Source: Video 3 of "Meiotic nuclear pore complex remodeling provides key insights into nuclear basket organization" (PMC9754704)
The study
The authors use live-cell fluorescence microscopy of budding yeast (Saccharomyces cerevisiae, SK1 background) to follow individual nuclear pore proteins (nucleoporins) through meiosis, comparing different parts of the nuclear pore complex.

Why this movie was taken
It belongs to a first set of movies, each showing one GFP-tagged nucleoporin together with a tagged histone. Here the nucleoporin is Nup1-GFP, a member of the nuclear basket, the part of the pore complex that connects the nuclear periphery and chromatin. Htb1-mCherry, a histone, marks the chromatin. Strain UB15303, with no other mutation or drug treatment described; cells are in sporulation medium at 30°C in a microfluidic plate. Left panel: merge, Nup1-GFP in green and Htb1-mCherry apparently in magenta. Right panel: one channel in grey, unlabelled, most likely Nup1-GFP alone. Wide-field images, maximum intensity projections over 8 µm, one every 5 min, played at 4 frames per second. No clock is printed. Scale bar 2 µm.

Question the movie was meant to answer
Where is Nup1 relative to the chromatin, and does its distribution or brightness change as the cell goes through meiosis?

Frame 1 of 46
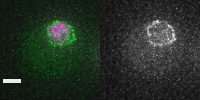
A single diploid yeast cell is on its way to making spores, and its one undivided nucleus is still bounded by an envelope studded with pore complexes. Each pore has a membrane-embedded core and, on its inner face, a basket facing the chromatin. Nup1 belongs to that basket; in other work it binds the inner nuclear membrane through an amphipathic helix and helps import receptors release cargo. Budding yeast divides its chromosomes inside a closed envelope, so pores are not dismantled wholesale as in animal cells. Two divisions must nonetheless split this nucleus into four gamete nuclei, and the movie asks whether Nup1 stays at the rim, leaves it, or changes in amount along the way.

For now Nup1 sits at the nuclear periphery, forming a grainy, nearly continuous ring about 3 µm across, as expected if clustered pores cover the envelope. The ring encloses the Htb1-marked chromatin, which is one uneven mass, with a histone-poor zone on one side that is probably the nucleolus. Nup1 lines that side too. The faint haze beyond the nucleus is probably cytoplasmic signal or autofluorescence. One round nucleus with no elongation places the cell before the first division, probably in prophase I, though chromatin alone cannot fix the substage.

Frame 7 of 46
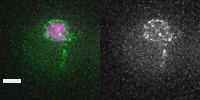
The nuclear envelope is being pulled about but stays closed, as expected of a prophase I nucleus. Over these 30 minutes the single nucleus keeps changing shape between time points: flattened, rounded, then briefly spurred at its edge. The chromatin shifts inside it without separating. In other work on yeast prophase I, cytoplasmic actin cables tug telomeres through a protein bridge across the envelope, stirring chromosomes and distorting the nucleus; that is probably the force here, though actin is not labelled.

The strongest distortion is new in this frame: a thin, beaded Nup1 strand reaches almost 3 µm from the nuclear edge into the cytoplasm, with no detectable Htb1. It is probably a drawn-out finger of envelope carrying pores. An elongating anaphase I spindle is less likely, since no chromatin follows, but a lasting extension would reopen that question.

Nup1 otherwise remains at the rim, grainier now but without clear loss.

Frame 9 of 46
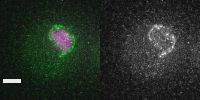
The nuclear envelope springs back from one distortion and is pulled into another, so the forces on this nucleus are brief and change direction. Within five minutes the Nup1-lined finger shrinks to a couple of faint beads as the nucleus rounds up, and by ten minutes no separate finger remains. Such rapid recovery supports a transient pull, probably by the actin-telomere linkage, and weakens the anaphase spindle alternative. In other work on yeast prophase, actin draws out long envelope protrusions, with or without a chromosome inside, and the nuclear shape is restored when the pull is lost (PMC8656277).

The whole nucleus is then drawn into a comma about 3.5 to 4 µm long. Chromatin stretches along with it as one mass, while a short Nup1-lined tip extends slightly past the Htb1 signal.

Nup1 now traces the convex side and the tip strongly but is weak along the flattened flank. Pores may be crowding away from that stretch, or it may be tilted or pressed by a neighbouring organelle such as the vacuole. One time point cannot show lasting redistribution, and Nup1 has not generally left the rim. The cell is still before the first division, but an undivided chromatin mass cannot tell late prophase I from metaphase I.

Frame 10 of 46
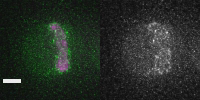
The whole nucleus, chromatin included, is now drawn out lengthwise, which could mark the start of anaphase I or an especially strong prophase pull. Within five minutes the comma-shaped nucleus, about 3.5 to 4 µm long, has become a narrow, curved body of roughly 5.5 µm. Htb1 runs its full length as one connected but uneven mass, heaviest at one end, with smaller clumps in the middle and at the other. An elongating spindle inside the closed envelope could spread chromosomes this way, so the spindle explanation is open again. Cytoskeletal pulling remains possible because no two equal masses have separated; only persistence or recoil can decide.

Nup1 still outlines the envelope, but its rim stands out much less: the edge falls by about 30% above the cytoplasm, while signal over the chromatin does not fall. Pores spread over a larger, narrower envelope would dim the edge, and part of Nup1 may also have loosened into the nucleoplasm. The second idea deserves weight because the membrane-embedded pore protein Pom34, in a matching movie, keeps most of its contrast between edge and interior as its nucleus elongates. One time point of a noisy, projected nucleus cannot establish detachment.

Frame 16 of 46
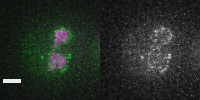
The cell has carried out anaphase I, when homologous chromosomes move apart, which settles the earlier question: the stretch was spindle-driven, not another prophase tug. Within five minutes the chromatin resolved into two substantial masses joined by a narrow bridge. This dumbbell never recoiled into one nucleus. Over the next 25 minutes the bridge thinned and the masses rounded up, while the whole figure shortened from about 6 to 5 µm end to end; now only a tapering Htb1 tail points across the gap, probably late-segregating chromosome arms or rDNA. The shortening and shape changes suggest the spindle is relaxing or disassembling, though it is unlabelled.

Nup1 lined both lobes and, earlier, the connecting neck, so most of it stayed with the envelope through meiosis I. Its edge was least distinct as the nucleus first stretched, then sharpened over 10 to 15 minutes, regaining most of its contrast with the interior though not its brightness. A brief, partial loosening of the basket at anaphase I onset would explain that, as would a change in nuclear shape; a complete release did not happen. The rim is now more punctate, probably from pore clustering. A few foci lie off the chromatin, one about 0.8 µm away, perhaps on an envelope bulge without detectable chromatin. Whether the envelope itself has separated cannot be resolved.

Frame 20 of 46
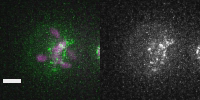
The cell has entered meiosis II, when sister chromatids separate, and it is now pushing chromatin into four outlying lobes while most Nup1 stays behind. Over the first ten minutes the two masses came together in projection and drew out into an S shape, consistent with a still-continuous envelope, though overlap could look the same. Nup1 still followed the curved flanks and some of the extending tips. Five minutes later small Htb1 lobes budded outward, and now four ring a central mass that still holds considerable chromatin, so segregation is incomplete. Two unlabelled spindles are probably driving this.

This is the first clear separation of Nup1 from segregating chromatin: the lobes carry little detectable Nup1, whereas bright foci crowd the centre. In other work, pore cores are held out of forming gamete nuclei and left in a discarded compartment. Nup1 may be retained with them, but without a core marker I cannot tell whether the basket is still attached.

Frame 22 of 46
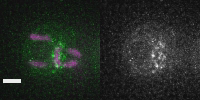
The cell is completing anaphase II as a five-part nuclear division: four chromatin sets move outward while most Nup1 stays in a central remnant. Over ten minutes the Htb1 lobes lengthen from about 1 to 2 µm and move farther apart. Htb1 is dim between three of the lobes and the centre, as it already was beside two of them five minutes ago, and the fourth lobe is still joined by brighter chromatin. Any thin envelope connections would be invisible here.

The central Htb1 has narrowed into a strip about 2 µm long, flanked by Nup1 foci. It is probably chromatin still to be pulled outward, since in other work young cells deliver their whole rDNA array and histone-bound chromatin to the gametes; aged cells leave some behind (PMC6711709). This cell's age is unknown.

In other work, growing prospore membranes enclose each lobe and keep pore cores outside, which could explain the retention. The central Nup1 has nevertheless weakened by roughly a quarter to a third over these ten minutes, with almost none appearing on the lobes, so some may already be dispersing, although focus and shape could contribute. Two small foci now touch one lobe's outer tip: possibly early return to a gamete nucleus, but a single frame near noise level cannot establish that.

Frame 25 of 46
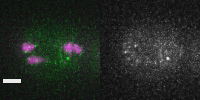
The four gamete nuclei are now separating from the discarded remnant, and Nup1 is changing places. Over the first ten minutes the chromatin sets compacted from stretched lobes towards rounded masses, while thin Htb1 tails pointed back to the centre; one set still tapers now. The pair nearer the remnant overlapped in projection and has only now resolved again into two masses. Central Htb1 held steady at first, then roughly halved between five and ten minutes into the interval, leaving thin tails, so most of it was probably late chromatin drawn outward.

Nup1 in the remnant has been declining steadily rather than all at once: it lost about a third over the first ten minutes and well over half of the rest in the last five, leaving a faint strip and one bright focus. Its return overlaps that loss. Five minutes ago, while the remnant was still the brightest structure, an arc of Nup1 already bordered one nucleus of the pair farther from it, and several small foci now sit against both nuclei of that pair. In other work the core pore proteins stay in the remnant long after basket proteins, including Nup1, return to gamete nuclei (PMC6711709). Nup1 is therefore probably leaving abandoned pore cores and binding gamete envelopes, though new synthesis could contribute.

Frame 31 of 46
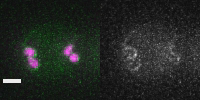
The gamete nuclei have regained a Nup1-lined rim, so the return suspected at the last note is now convincing. Within five minutes the remnant's strip and bright focus vanished, and Nup1 foci clustered around both nuclei of the far pair, the pair that lay farther from the remnant. Five minutes later these foci formed a clear ring, just over 1 µm across, around one set and a patchier one around its neighbour. Peripheral Nup1 is still there 20 minutes on, uneven but recurrent. The near pair shows only faint partial arcs at any one time, but across the time points the signal around one of them repeatedly peaks at its edge, and its companion shows a weaker hint, so all four are probably recovering Nup1.

The remnant's emptying does not require its destruction: in a matching movie of the membrane-embedded pore protein Pom34, the core still crowds the remnant more than an hour after anaphase II. Nup1 therefore most likely detached from abandoned pore cores and rebound gamete envelopes, through membrane or chromatin contacts, although synthesis could contribute. The rims reach only about half the prophase edge signal, so part of the old pool may be lost or dispersed, though bleaching and smaller nuclei could also lower it.

The Htb1 tails have retracted and the chromatin has compacted into rounded masses, consistent with completed meiosis II. The nuclei within each pair now touch in projection, probably repositioning as spores form.

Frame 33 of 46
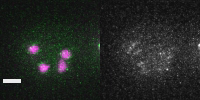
The gamete nuclei are rearranging within the cell, as expected once meiosis II has left each one physically separate. Within five minutes the far pair, which had touched in projection, comes apart. Over the next five, one of these nuclei shifts about 1.1 µm toward the other pair, leaving its former partner outlying. The near pair also turns sharply, with at least one member moving 1 µm or more; the two still touch in projection, so their contact has outlasted the move and which is which cannot be followed. Two distant pairs, roughly 4 to 5 µm apart, thus become a looser group in which the moved nucleus lies about 2 µm from nuclei on either side. Growing spores are probably repacking into a tetrad. Vacuolar lysis is an unlikely cause this early, since in other work the pore remnant is cleared with it only several hours after the divisions (PMC6711709).

Nup1 remains in patchy foci around the far pair, less ring-like than before. Both nuclei of the near pair now also show more signal at their edges than at their centres, which supports return to all four. The signal is too close to noise to show loss or gain, and no central Nup1 cluster has reappeared.

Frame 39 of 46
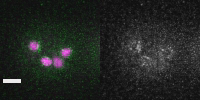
The gamete nuclei have settled into a quieter phase in which Nup1 is kept at their new envelopes, with little further change over 30 minutes. Peripheral foci and partial rings recur around the outlying nucleus and the one that had moved away from it. Taken over the six time points, Nup1 also peaks at the edge of the near-pair nucleus that stands apart, about half a micrometre from its centre. The other near-pair nucleus, crowded between neighbours, has the weakest edge but still carries more Nup1 than the surrounding cytoplasm. This makes return to three nuclei convincing and to the fourth likely; the changing gaps are within noise. The edges keep roughly half their prophase signal, and no central cluster returns, so there is no sign of rapid resynthesis or a lasting remnant pool of Nup1.

Htb1 stays in four compact masses about 1 µm across. The nucleus that had crossed the gap shifts roughly 0.7 µm in the first five minutes, after which movements are mostly smaller, and it ends up touching its crowded neighbour in projection. Such slowing would fit spores packing within the ascus, though their walls are unlabelled.

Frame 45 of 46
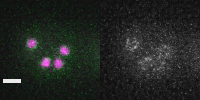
The gamete nuclei hold steady with Nup1 kept at their envelopes, so its return looks like a stable outcome of meiosis rather than a passing stage. The outlying nucleus shows this best: its foci repeatedly form a hollow ring about 1 µm across, peaking at the edge of the Htb1 mass, as expected for envelope-bound rather than chromatin-wide protein. Single views of the other three blur into haze, but over these 30 minutes each repeatedly shows the same pattern, brighter at the edge than at the centre. Nup1 has therefore returned to all four. A bright focus beside the neighbouring nucleus lasted one time point and is not an event.

Nup1 shows no clear rise over these 30 minutes, so new synthesis, if any, is slow or balanced by loss and bleaching. The four chromatin masses stay compact and shift by less than about 0.5 µm overall, while the two nuclei that touched part slightly. Such limited motion fits nuclei confined in maturing spores. Whether Nup1 now sits in complete, working pores needs a core nucleoporin marker and an import test.

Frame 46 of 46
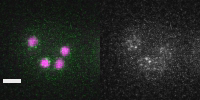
The gamete nuclei end the movie essentially unchanged, with Nup1 still held at their edges. The four Htb1 masses stay compact and shift by only about 0.2 µm or less in these five minutes. Nup1 foci border the nucleus nearest the outlying one more distinctly, two of them on the edge facing its neighbours, while the ring around the outlying nucleus breaks into foci mostly along one side. Such changes are within the frame-to-frame flicker, so they do not show pores moving or clustering, though signal at both edges again fits envelope-bound protein. The other two nuclei are hard to read in this single view, but still carry more Nup1 than the cytoplasm around them, in line with the edges they have shown repeatedly.

Across the movie, Nup1 follows the envelope through meiosis I, perhaps loosening briefly as anaphase I begins. It parts from the chromatin during meiosis II, then returns to all four gamete nuclei at roughly half its prophase edge signal. Detachment from discarded pore cores and rebinding is the likeliest explanation, because the core stays in the remnant in other work, but proving it needs both parts labelled in one cell and a way to tell old Nup1 from new.

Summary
Budding yeast divides its chromosomes inside a closed nuclear envelope, then builds four gamete nuclei and discards the rest. Nup1, on the chromatin-facing side of the pores, rings the single nucleus at 0 min. Probable cytoskeletal pulling distorts that nucleus without separating its chromatin. From 45 to 50 min it stretches and the chromatin resolves into two masses (anaphase I). Nup1 lines both lobes and their connection, although its rim briefly loses contrast with the nuclear interior at 45 min and regains most of it by about 60 min. In meiosis II four chromatin lobes push outward (90 to 105 min), while most Nup1 stays in a central remnant. Forming prospore membranes, unlabelled here, probably keep the old pores out, as known from other work. Central Nup1 declines from about 100 min, drops fastest between 115 and 125 min, and is then gone. Its return overlaps that loss: an arc borders one gamete nucleus at 115 min, and a clear ring surrounds it by 130 min. From about 160 to 225 min the compact nuclei resettle and then hold nearly still, all four keeping dim peripheral Nup1, probably while spores mature.

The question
The movie answers most of this. Nup1 surrounds chromatin before and through meiosis I (frames 1 to 16), stays behind as chromatin leaves in meiosis II (frames 20 to 23, clearest at 22), and returns to gamete nuclei (from frame 24, rings by 27). Return is plain for the pair farther from the remnant; for the other two it rests on weak edges that recur over many frames, convincing by frames 40 to 46. Brightness is less certain: the rim falls by about 30% at frame 10, and gamete edges reach roughly half the prophase level, but bleaching, focus and projection were not controlled. Detachment and rebinding is favoured, because in a matching movie the core protein Pom34 stays in the remnant for more than an hour longer, and the same contrast between core and basket is reported elsewhere (PMC6711709). New synthesis of Nup1 cannot be excluded.

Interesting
1. A Nup1-lined finger without detectable Htb1 extends almost 3 µm at 30 min and is gone by 40 min. Pores may travel into envelope protrusions that chromatin does not fill, as actin-pulled membrane tubes do in other prophase cells (PMC8656277). The finger is fairly sure; the cause is a guess, and division followed within 15 minutes, so the cell may already have been in metaphase I. Test it with membrane, spindle and telomere markers, and latrunculin or *csm4*Δ.

2. Nup1's rim contrast dips for about 10 minutes at anaphase I onset. In matching movies Nup60 and Nup2 dip more deeply at this time, while core Pom34 does not, so the basket may loosen partly and transiently in meiosis I. I am fairly sure of the dip, unsure of the cause, since nuclear shape changes too. Image Nup1 with Pom34 in one cell every minute, with optical sections.

3. Nup1 empties from the remnant over about 25 minutes, the last ten overlapping its appearance at gamete nuclei. This suggests a timed release of the basket from abandoned pores. The timing is clear, transfer likely. Photoconvert central Nup1 alongside a core nucleoporin, and mutate its membrane- and chromatin-binding regions.

